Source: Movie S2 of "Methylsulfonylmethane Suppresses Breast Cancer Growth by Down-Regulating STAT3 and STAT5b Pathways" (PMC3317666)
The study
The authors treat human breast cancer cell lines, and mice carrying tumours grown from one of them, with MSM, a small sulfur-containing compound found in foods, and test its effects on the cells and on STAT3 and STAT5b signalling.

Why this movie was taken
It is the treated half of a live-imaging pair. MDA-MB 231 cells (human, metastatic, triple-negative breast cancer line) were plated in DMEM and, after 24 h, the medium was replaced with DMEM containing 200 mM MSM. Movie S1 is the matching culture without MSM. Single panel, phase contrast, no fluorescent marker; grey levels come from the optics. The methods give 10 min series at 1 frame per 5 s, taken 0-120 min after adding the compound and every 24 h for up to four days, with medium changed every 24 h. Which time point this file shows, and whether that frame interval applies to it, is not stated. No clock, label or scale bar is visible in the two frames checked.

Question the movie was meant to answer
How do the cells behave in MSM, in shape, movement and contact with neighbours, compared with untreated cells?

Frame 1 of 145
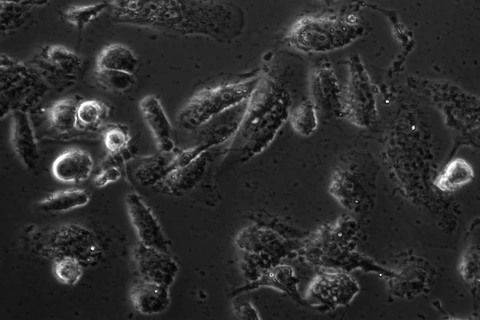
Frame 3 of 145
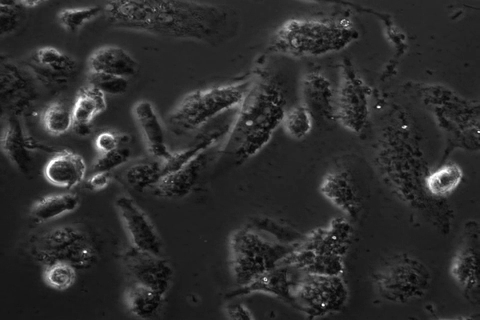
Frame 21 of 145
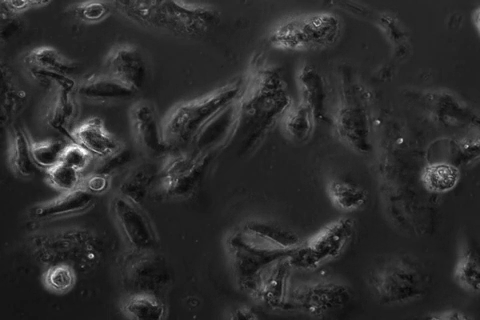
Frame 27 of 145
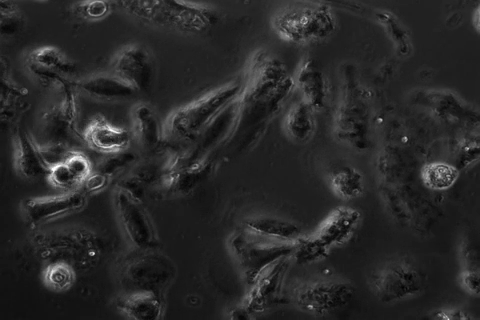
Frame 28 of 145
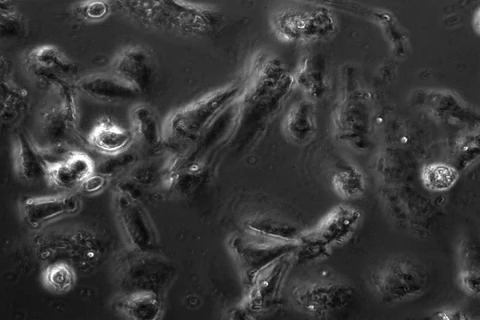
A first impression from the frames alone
The only division seen follows a very long rounded phase with a plate-like bar. Seen: the cell is already round at frame 1, shows a dark bar from about frame 4 that is clearest at 8-10, and furrows only at 20-21. Rounding therefore lasts at least 19 images. My notes give about three to six images for untreated divisions in Movie S1. Inference: if both movies share an interval, metaphase or anaphase onset is delayed, perhaps by the spindle checkpoint, by 200 mM solute acting on spindle or cortex, or by too little rounding force. Because an aligned plate seems to form early, a late anaphase is a sharper hypothesis than slow spindle assembly.

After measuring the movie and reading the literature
One treated cell divided unusually slowly
In the MSM-treated culture 1 of 1 dividing cells stayed rounded for at least 19 images before splitting, longer than any of 22 untreated divisions on what appears to be the same clock (median 4, longest 13), but one unusually large cell cannot show that MSM is the cause.

What cannot be tested comes first: there is no chromatin marker, osmolarity control, checkpoint inhibitor or second treated division. The cause of the delay is therefore open.

A cell preparing to divide rounds up, aligns its chromosomes, then pinches in two. In the MSM movie one round cell at left is already rounded in the first image, shows a plate-like dark bar from about image 4, and pinches at 20-21. The first reader's description holds.

The main doubt was whether the two movies share a frame interval. They appear to. Movie S1 is padded with duplicates, but removing them leaves exactly 145 images, as in S2, and brightness flashes strike both at the same image numbers (20 shared; r=0.83 at zero lag, next best 0.30). Fig. 6 shows the opening image of S2 as its 72 h panel, so this cell had been in MSM for three days. The interval itself is inferred: about 10 min makes control timing sensible; 5 s does not.

On that clock 22 untreated divisions took a median of 4 images from rounding to furrow, range 2-13. The 1 treated division took at least 19; 0 of 22 controls did. The controls do have a slow tail (9, 11, 13, and one unfinished) that the first reader missed.

The treated cell looks abnormal. At images 4-11 its inner diameter is 24-27 pixels against a control median of 20, and after pinching one daughter stays round for another 45-50 images. That favours an abnormal cell dividing badly over a general effect of MSM. Evidence goes against size as the whole answer: later fits of the same cell overlap the controls, and two slow untreated cells were of normal size. Those two were also poorly rounded, like the treated cell.

'Late anaphase' is less secure than 'late furrow'. A bright line beside the bar, its tilting, and an extra compartment at 13-19 allow earlier segregation with slow cytokinesis. My contrast score could not detect plates reliably.

The passages and figures I read in the source do not report mitotic timing. The nearest MSM work describes proliferation arrest and senescence; hyperosmotic medium lengthens the MDA-MB-231 cycle; metaphase arrest is known with other agents.

Verdict: one long rounded phase is real and the interval objection is answered, but one left-censored, abnormal cell cannot establish an MSM effect on anaphase. Decisive test: H2B-labelled cells at 0 and 200 mM MSM with an osmolarity-matched control, size measured, and an Mps1 inhibitor.

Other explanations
1. Ordinary slow tail of MDA-MB-231 mitosis, caught because a long event is likelier to be in progress at frame 1: about 22%. For: 3 of 22 controls took 9-13 images and one is unfinished, some late in the film; slow controls share the poor rounding. Against: 0 of 22 reach 19.
2. MSM, or its roughly 200 mOsm solute load, delays anaphase in ordinary cells: about 18%. For: the only treated division exceeds every control. Against: n=1, cell not ordinary, no osmotic control, bar not proven to be chromatin.
3. Segregation near frames 9-13, then slow cytokinesis: about 12%. For: bright line beside the bar 8-11, bar tilting 12-16, second compartment 13-19, division axis oblique to the first bar. Against: outer furrow only at 20-21; controls pass from elongation to two lobes in about one image; focus or an overlapping lobe could mimic it.
4. Non-mitotic or overlapping cells: about 3%. Against: bar, then abrupt pinch into two lobes.
5. Different frame intervals: effectively excluded by shared flashes.

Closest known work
Nearest by compound: PMC2915910 (opened by keyword): 200 mM methyl sulfone in mouse melanoma reduces proliferation and DNA synthesis, framed as G1 quiescence/senescence; urea as osmolarity comparison. No mitotic timing in passages returned.
Nearest by cell line and rival: PMC8242012 (opened by keyword): MDA-MB-231 under PEG/sorbitol to 460 mOsm; longer cycle and S/G2/M, fewer completing mitosis. No rounding-to-furrow time in passages read; 30 min frames.
Nearest by kind: PMC5650293 (opened by keyword): Wee1 inhibition prolongs HeLa mitosis, median 203 vs 60 min, with metaphase arrest.
PMC4964498 (opened by keyword): MSM in colon cells; no mitotic timing in passages read.
Not opened, abstract openings only: PMC7877541 (cell size and checkpoint silencing), PMC9957731 (polyploid giant cancer cells), PMC4633041, PMC4472404.
Left as new: one slow MSM-treated division timed against 22 controls; no mechanism.

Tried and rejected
Line-contrast score for the plate: failed its control, not used. One panel of treated crops was off-centre, redone in a check. Diameter fit failed on control L5 (24.6 px, aspect 1.75), excluded. 'Large size explains slowness' was weakened by two slow, normal-sized controls. Other bright round treated cells: the right-hand one (frames 1-35) blebs and stays rounded; another rounds at 135-136 and blebs at 145; neither divides. Long-lived round cells in S1 that never divide were not counted. Unequal frame interval rejected by shared flashes. Duplicate frames in S1 removed.

